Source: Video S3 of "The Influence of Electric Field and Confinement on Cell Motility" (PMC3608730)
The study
The authors built a microfluidic chip with integrated silver/silver chloride electrodes and used it to follow single NIH 3T3 mouse fibroblasts, with or without a direct-current electric field, either on an open surface (1000 µm wide channel) or confined in narrow channels. They tracked cell paths to measure speed, persistence and direction of movement.

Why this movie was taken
It is the no-field condition for confined cells. The 3T3 cells are inside channels 20 µm wide and 80 µm high, whose inner surfaces were coated with fibronectin. No field is applied, as the printed label "No Field" says; in the matching field experiments the field runs along the channels. Imaging is phase contrast with a 10X objective, with no fluorescent marker. It is a single view with several parallel channels running horizontally; the areas between them are not channel. The methods give one image every 5 min for 3 h, which fits the 37 frames; no clock is printed. Scale bar 100 µm.

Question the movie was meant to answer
How do fibroblasts confined in narrow channels look and move when no electric field is applied, and is there any preferred direction?

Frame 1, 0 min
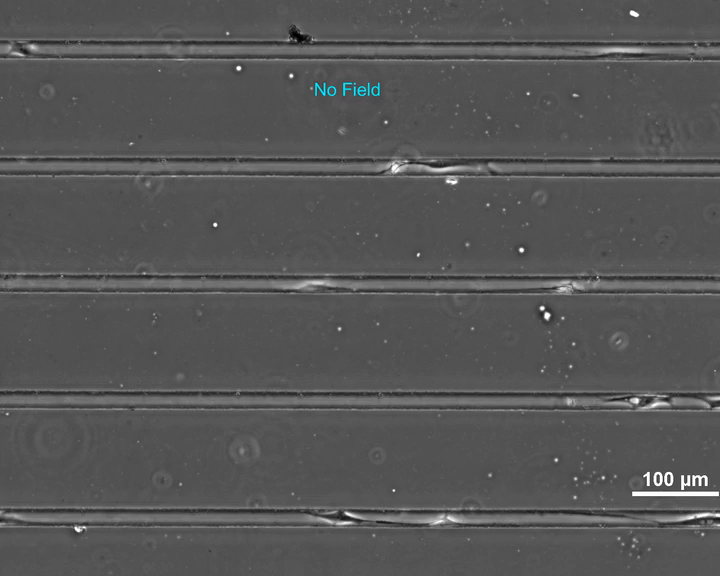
These NIH 3T3 fibroblasts are held in fibronectin-coated channels narrower than the cells would normally spread, so they can migrate only one way or the other along the channel. From other work, a fibroblast crawls by polymerising branched actin at its front, gripping fibronectin through integrins, and pulling its rear free with actomyosin contraction. Confinement leaves it to settle which end becomes the front. With no field, nothing imposed favours either end, so the movie asks whether each cell's own polarity, or contact with neighbours, produces any shared bias.

The cells are already attached and spread: most are stretched into spindles along the channel, with a thicker, phase-bright body and long, thin processes, some reaching 100 µm or more. Several bodies and processes lie along a side wall, which suggests that the cells adhere to the coated walls as well as the floor, though in an 80 µm deep channel this view cannot give their height. Some cells are isolated, while those in the lower two channels sit close together or touch end to end, where contact could block or redirect them. A tapered process could be a leading protrusion or a trailing tail, so one frame cannot show direction.

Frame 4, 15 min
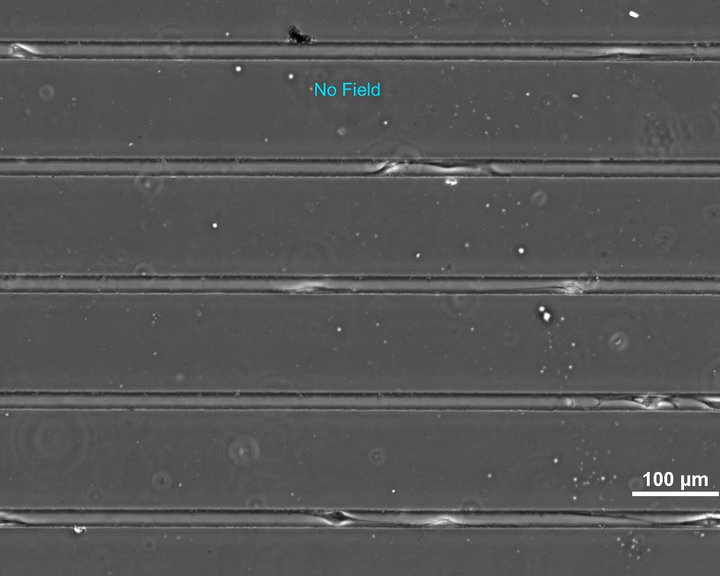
The fibroblasts are remodelling their ends faster than they are moving their bodies, and they do not agree on a direction. In the third channel down, the left-hand cell's body creeps left by about 10 µm while its neighbour's shifts slightly right. In the second channel, the two outer ends of the elongated cell or touching pair both advance, in opposite directions. Such opposed protrusion would leave little net displacement if this is one cell, or separate the bodies if it is two.

In the fourth channel, a process pointing into empty channel gains a broader, blunt tip by 15 min, although the nearby body has moved slightly the other way. The tip is probably a new actin-driven lamellipodium, so protrusion has not yet pulled the body along. In the lowest channel, one cell's left-hand process shortens while its body stays in place, consistent with partial retraction. Fifteen minutes is too short to call any of this persistent migration.

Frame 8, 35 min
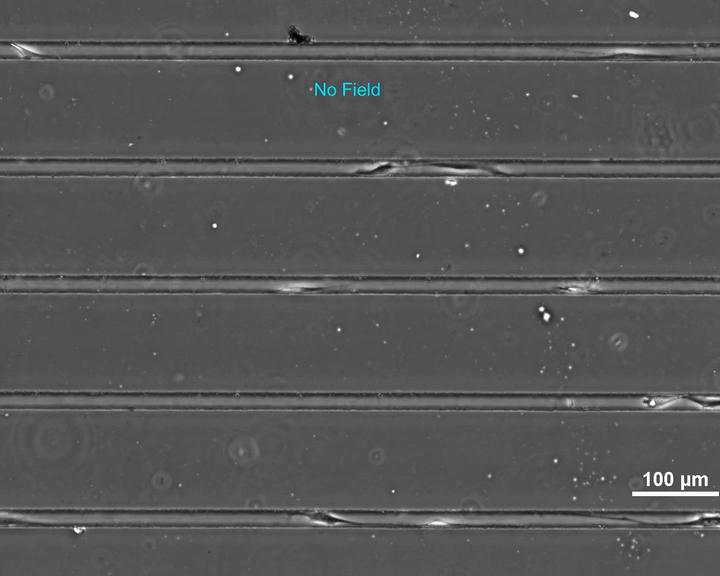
The fibroblasts are now releasing rear attachments, and release is much faster than crawling. In the fourth channel, the long process holds its tip nearly still until 30 min, then is withdrawn by roughly 50 µm before 35 min, leaving a compact, phase-bright end on a cell whose body has shifted slightly right. A hold followed by a sudden collapse suggests that integrin adhesions at the tip gave way under actomyosin tension. I earlier called that broadened tip a probable new lamellipodium, but it now looks more like an anchored tail, or a failed protrusion.

The right-hand cell in the third channel also loses most of its visible leftward process, mainly between 25 and 30 min, with little body movement.

Elsewhere, the left end in the second channel extends by about 20 µm while the right end gains less. In the lowest channel, the cell left of centre moves about 15 µm left behind a lengthening process. The cells still share no direction.

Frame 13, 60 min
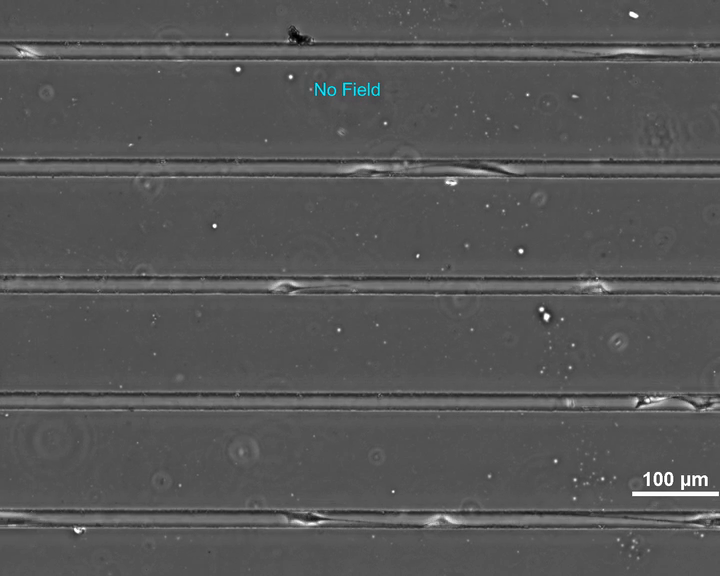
Several fibroblasts now show persistent polarity, but in opposite directions. In the third channel, the right-hand cell spreads rightward by 45 min while its left-hand tail stays anchored. Between 50 and 55 min the tail shortens by about 25 µm, leaving a compact body roughly 20 µm right of its 35 min position. This fits front adhesion and protrusion loading the tail until its integrin attachments fail. The left-hand cell has instead drawn its body 10–15 µm left, and its thin rear process still reaches back along the channel.

In the second channel, two thick bodies move apart, left and right, leaving a thin bridge. That favours a touching pair, perhaps repelled by contact, over one cell, but the bridge leaves this open.

In the lowest channel, the cell left of centre goes another 20 µm or so left, trailing a long process. In the fourth, the retracted end advances again by about 10 µm from 50 min and broadens, so my "anchored tail" label was too fixed: this end can still protrude.

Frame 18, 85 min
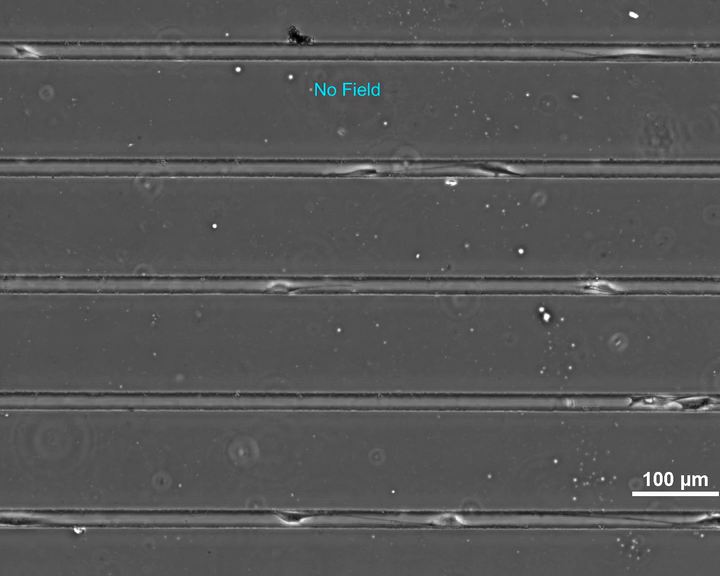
Most fibroblasts keep the polarity they had already settled on, still with no shared direction. In the lowest channel, the cell left of centre crawls another 15–20 µm left, about 0.7 µm/min, while the neighbour behind it shifts about 10 µm right. A thin thread now spans the whole gap between these two bodies. In the second channel, the left body's front gains about 20 µm; the right body draws up behind an outer end that advances only slightly, and the bridge between them thins. Both pairs are therefore pulling apart while still joined, or nearly so, by a stretched thread. That suits sister cells after division as well as contact repulsion, and independent polarities would look the same.

In the third channel, the left-hand cell creeps left by under 10 µm with its tail tip still fixed, so adhesion may be limiting it. The right-hand cell, compact after its tail release, re-extends rightward by about 15 µm.

In the fourth channel, the end facing empty channel advances by under 10 µm. Behind it, a thick, dark body slides in from the edge of view by about 15 µm, clearest from 75 min. It is probably a second cell following the first. The top-channel cells barely move.

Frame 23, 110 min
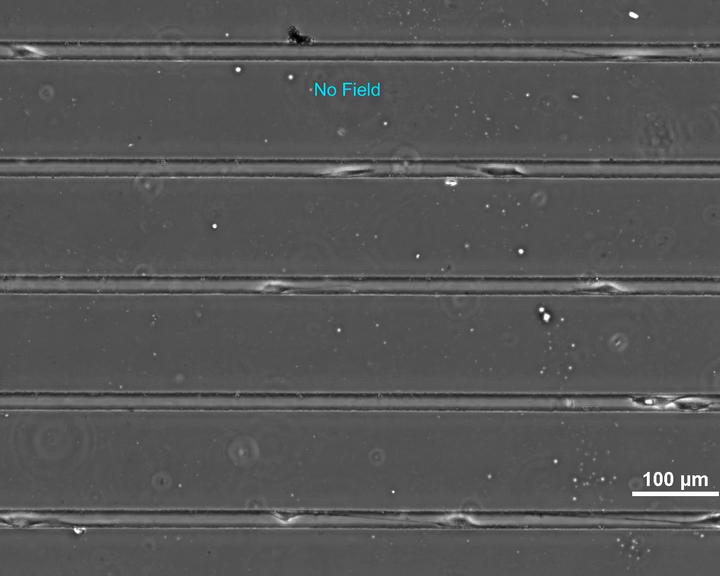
The second-channel fibroblasts become visibly separate. Between 90 and 95 min the right-hand cell's rear process, which formed most of the thin bridge, snaps back by roughly 40 µm or more. It ends in a dark bulb, then shortens only slowly to 110 min. This supports two cells over one, and its suddenness suggests that a stretched attachment failed and recoiled. Yet both bodies move only slightly as it happens, so here recoil reshapes the cell rather than carrying it along.

In the lowest channel, the cell left of centre slows to about 10 µm leftward and its body flattens against the wall, while the neighbour behind it moves some 10–15 µm right. The thin thread still runs from one to the other, so these two have not fully parted. It could be a stretched tail or a bridge left from division: in other fibroblasts on fibronectin, migrating daughters can pull on such a bridge until it ruptures (PMC5823655). At the left edge of view, a further cell spreads a broad front across the channel near 100 min and shifts under 10 µm right.

The third-channel cells keep creeping apart, each by about 10 µm. In the fourth, the end facing empty channel stalls despite open space ahead, while the body behind closes up on it. Directions still differ, with no common bias.

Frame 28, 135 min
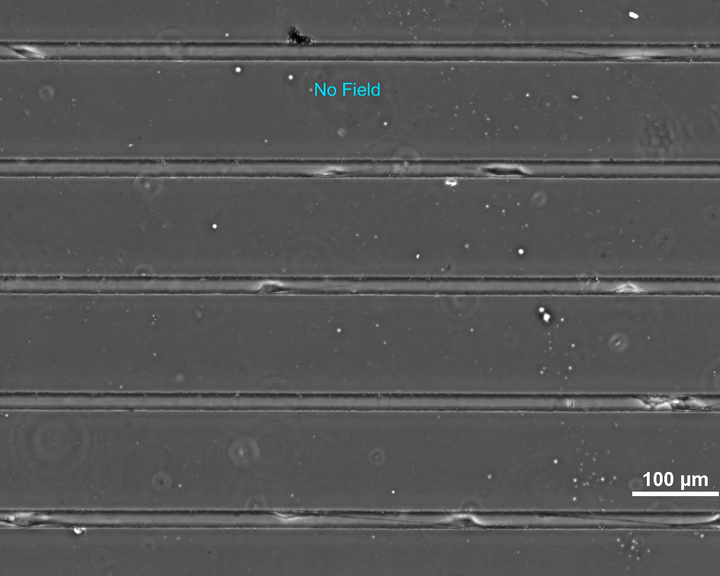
The right-hand fibroblast in the third channel completes a step by contracting before it spreads again. Its body shortens by 120 min, then jumps about 15 µm right by 125 min as a compact, phase-bright form against one wall. It reflattens by 135 min, some 20 µm ahead of its 110 min position. This probably reflects rear adhesions yielding to actomyosin tension, followed by renewed adhesion and protrusion. Here, unlike in the second channel earlier, rear shortening accompanies real displacement.

In the second channel, the left-hand cell crawls roughly 20 µm farther left. Its neighbour mainly shortens its rear process and stays nearly put, so the widening gap comes mostly from one cell's own polarity. Continued movement after separation does not need ongoing contact, though an earlier contact could have set its direction.

In the fourth channel, the front cell's outer end draws back slightly while the cell behind edges in under its rear, so the two overlap along a slanting boundary. Neither passes the other, as expected if the front cell blocks the one behind. In the lowest channel, the cell left of centre stalls while its neighbour edges under 10 µm right, the thread between them still intact. Directions remain mixed.

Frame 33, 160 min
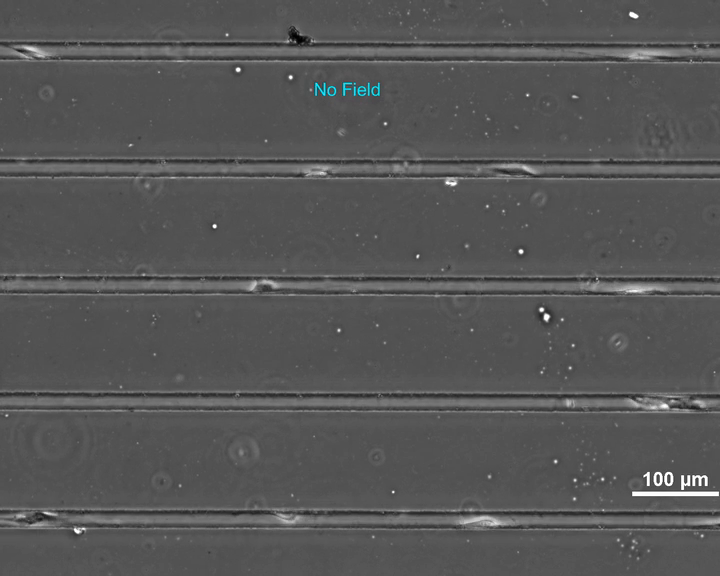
Stored tension is now released as fast tail collapse, well above crawling speed. In the lowest channel, the thread joining the central pair is lost first, between 135 and 140 min, leaving a short dark stub behind the left cell and a thick rear on its neighbour. The pair is then fully parted; the neighbour flattens and ends 15–20 µm farther right, while the left cell hardly moves. Next, a cell at the right edge of view, which keeps a process well over 100 µm long until 140 min, loses it: by 145 min only a dark, beaded stub of about 60 µm remains, and by 150 min it is almost out of view. This recoil, nearly 30 µm/min at least, suggests sudden adhesion failure followed by elastic and actomyosin-driven retraction. Whether the two releases are linked is unclear.

The cell entering at the left edge moves about 10–15 µm right. In the third channel, the right-hand cell stays compact until 145 min, then spreads along the wall by 155 min, moving about 10 µm right and repeating its contract-and-spread cycle. Its partner moves about 10 µm left.

The second-channel cells again part, each by 10–15 µm. In the fourth, two distinct bodies now sit end to end across a short overlap, strengthening the two-cell reading. Polarities persist without common bias.

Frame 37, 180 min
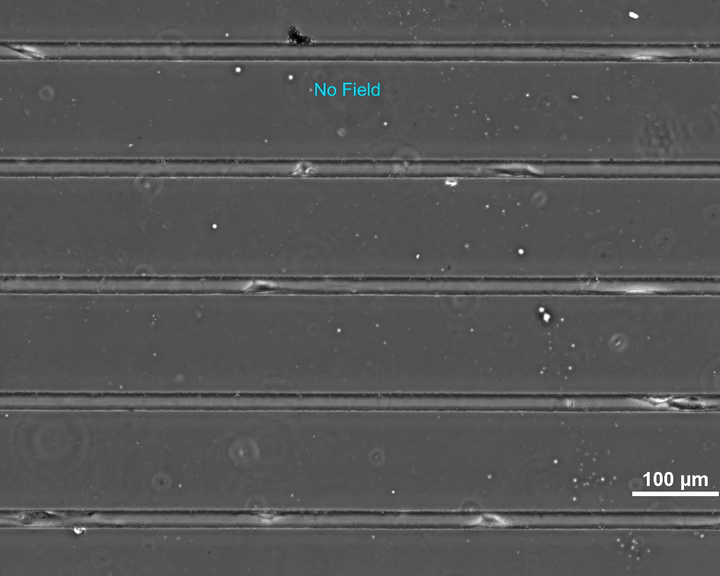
The cell left of centre in the lowest channel resumes its earlier leftward course, so a stall did not erase its polarity. It contracts into a bright crescent against one wall by 165–170 min, then spreads back across the channel, advancing about 20 µm overall. The neighbour behind it moves roughly 10 µm right and by 170 min reaches from one side wall to the other, probably by forming new integrin adhesions on the opposite wall. At the left edge of view, another cell creeps about 5 µm right behind thin processes that point toward the left-moving cell. The two are heading for each other, but well over 100 µm of empty channel still lies between them.

In the second channel, the left-hand cell rounds into a compact form that spans the channel, 15–20 µm farther left, while its partner barely moves. In the third, the left-hand cell edges under 10 µm left; its counterpart barely advances.

Over three hours, individual cells kept their own directions, but opposite choices persisted to the end. These few cells show no evident shared bias without a field.

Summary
Fibronectin-coated channels reduce each fibroblast's choice to two directions, and its own front–rear polarity appears to set which it takes. From other work, actin protrusion and integrin adhesion advance the front while actomyosin contraction frees the rear. Without a label, the movie shows only the resulting shape changes.

At 0 min most cells are stretched spindles. Their ends remodel first: in the fourth channel a long process collapses by about 50 µm between 30 and 35 min. By 60 min several cells have persistent but opposite directions. The second-channel bodies draw apart and their thin bridge snaps back between 90 and 95 min, indicating two cells. The third-channel right-hand cell contracts and jumps about 15 µm right at 120–125 min, then re-spreads. In the lowest channel a thread joining the central pair is lost between 135 and 140 min, and a process over 100 µm long at the right edge collapses between 140 and 145 min, far faster than cells crawl. By 180 min the six most mobile bodies have moved roughly 55–110 µm, about 0.3–0.6 µm/min net. The right-hand top-channel cell drifts only about 25 µm, and the left-hand one hardly moves.

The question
Confined fibroblasts without a field look like thin, often wall-hugging spindles with long tails, alternating with short, compact forms. They move intermittently, by protruding, contracting and releasing their rears, yet usually keep their direction. I see no common preferred direction. Four cells travel left: the left-hand cells of the pairs in the second, third and lowest channels, and the rear cell in the fourth. Five travel right: the three right-hand partners, the right-hand top-channel cell, and the cell entering the lowest channel at the left edge. The movie answers appearance and movement clearly, but direction only partly: nine cells are few, several may not be independent of their neighbours, and a weak bias would go unnoticed. A strong one would show. In the companion movie of similar channels under a 5.5 V/cm field, all eight cells measured moved toward the cathode.

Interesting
First, three pairs diverge. This could reflect contact repulsion, sister cells separating after division, or chance. Two pairs stay joined by a stretched thread that then vanishes within 5 min, which fits sisters or touching tails; in other fibroblasts, traction from migrating daughters can rupture the bridge between them (PMC5823655). The split is clear, but its cause is uncertain; the third-channel pair starts about 300 µm apart, so contact during the movie cannot explain it. Filming from before division, and comparing isolated cells with colliding pairs, would test this.

Second, tail retraction does not always move the body: it hardly does in the second channel at 90–95 min, but does in the third at 120–125 min. Perhaps front adhesion or wall grip decides whether contraction shortens or carries the cell. I am fairly sure of the difference, not the cause. Labelled paxillin and myosin, with partial blebbistatin inhibition, would test it.

Third, in the fourth channel a rear cell closes up by roughly 45 µm, then stalls against the front cell with a short overlap. They end in tandem and never pass, although the 80 µm depth might seem to give room. Colliding neural crest cells on narrow lines likewise rarely walk past each other (about 2%; PMC5161303). I am fairly sure there are two cells. Membrane labels with confocal z-stacks would show whether they touch or lie at different heights.

